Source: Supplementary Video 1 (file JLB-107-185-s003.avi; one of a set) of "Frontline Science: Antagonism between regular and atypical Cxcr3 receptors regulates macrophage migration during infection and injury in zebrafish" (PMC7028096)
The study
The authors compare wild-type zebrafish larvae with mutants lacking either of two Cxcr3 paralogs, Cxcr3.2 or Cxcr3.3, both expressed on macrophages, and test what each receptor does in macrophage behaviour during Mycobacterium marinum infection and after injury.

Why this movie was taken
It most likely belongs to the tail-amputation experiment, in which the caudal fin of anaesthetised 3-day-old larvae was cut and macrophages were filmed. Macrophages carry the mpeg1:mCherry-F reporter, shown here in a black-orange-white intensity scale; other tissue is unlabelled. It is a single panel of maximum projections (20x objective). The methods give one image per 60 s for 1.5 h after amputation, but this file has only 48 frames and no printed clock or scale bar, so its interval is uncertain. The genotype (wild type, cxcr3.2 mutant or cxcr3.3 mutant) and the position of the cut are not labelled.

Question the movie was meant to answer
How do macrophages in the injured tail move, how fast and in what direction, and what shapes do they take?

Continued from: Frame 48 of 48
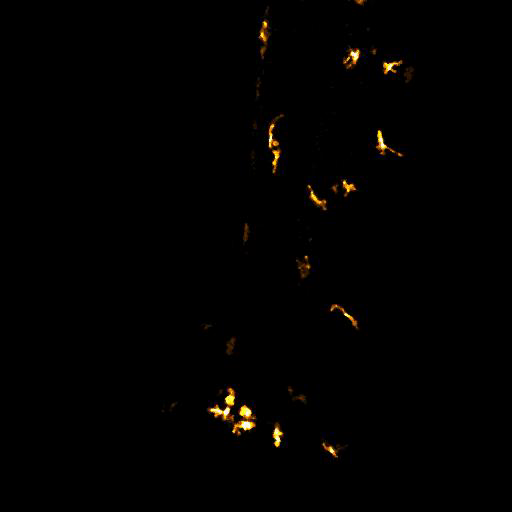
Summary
Macrophages crawl by pushing out actin-driven processes, letting one front win, and then probably pulling in the rear by actomyosin contraction. Here most move unevenly but with net progress toward a curved row at one end of the field. The interval is uncertain, so times are frame numbers (48 frames would be about 47 min at 60 s each, or about 90 min if they span the whole 1.5 h).

Two mid-tail macrophages make the full journey. One crawls down the side and enters the row's cluster by frame 27, about 11 rounded-cell diameters along the tail. The other stalls, fades, reappears and settles in the row by frames 35-36, about 15 diameters. The row's labelled area rises by about two-thirds from the first to the last six frames, mostly after frame 24, against about one-third for the rest of the tail.

One long cell rounds up (8-9), elongates crosswise (14) and separates into two (20), probably by mitosis. A second rounds into a smooth ball (25), lengthens (28), pinches (30) and parts (33), the clearest division. Its daughters resume probing at once.

Row macrophages form a near-continuous chain (38), then swap partners and end as two knots (41-48). Shifting contacts suggest a local cue or reversible adhesion rather than fusion.

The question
The movie answers this partly. Shape is clearest: cells switch between compact, spindle, branched and arched forms, often within a few frames (3-6, 33-35, 44-47). Direction shows a net rowward bias with detours: besides the two arrivals, several far cells and one newer daughter end nearer the row, although cells pause, move sideways or reverse on the way. The first pair of daughters gains almost nothing. Speed can only be judged relatively: the two arrivals averaged about 0.4 rounded-cell diameters per frame along the tail, the newer daughter nearer the row a similar rate in frames 38-48, clustered cells little net, and some dim bodies moved about two diameters per frame. In tail-wounded larvae, macrophages starting close to the wound likewise show lower speed and net displacement than distant ones [PMC7917198]. Without a scale or confirmed interval, I cannot give real speeds. No bright cell passes beyond the row's end, which fits a tissue edge and makes a wound there likely, but the cut is not marked. The paper's two companion movies are also unlabelled: in one, macrophages crowd a straight line at the same end throughout; in the other, none gather there. Cxcr3.2 and Cxcr3.3 effects therefore remain unanswered here.

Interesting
First, two divisions among roughly 15-20 macrophages suggest that local proliferation may add to macrophage numbers alongside recruitment. Both took about five or six frames from first lengthening to parting, which supports calling both mitosis. I am fairly confident of the second and moderately confident of the first. A nuclear reporter with mpeg1, compared between cut and uncut fins, would test this and whether injury raises the rate.

Second, the first pair of daughters crawled apart along the tail axis (19-25), then returned and nearly met close to the mother's original site (47-48). This could mean a vessel or tissue boundary guides them, or that the site retains them. Confidence is low from one pair; a vessel or basement-membrane label and many tracked sister pairs would help.

Third, several faint, elongated bodies lie along one line and barely move from frame 1 to 48, while other dim cells travel quickly. They may be sessile macrophages, but autofluorescent pigment cells seem at least as likely. Non-transgenic siblings and spectral imaging would separate these.

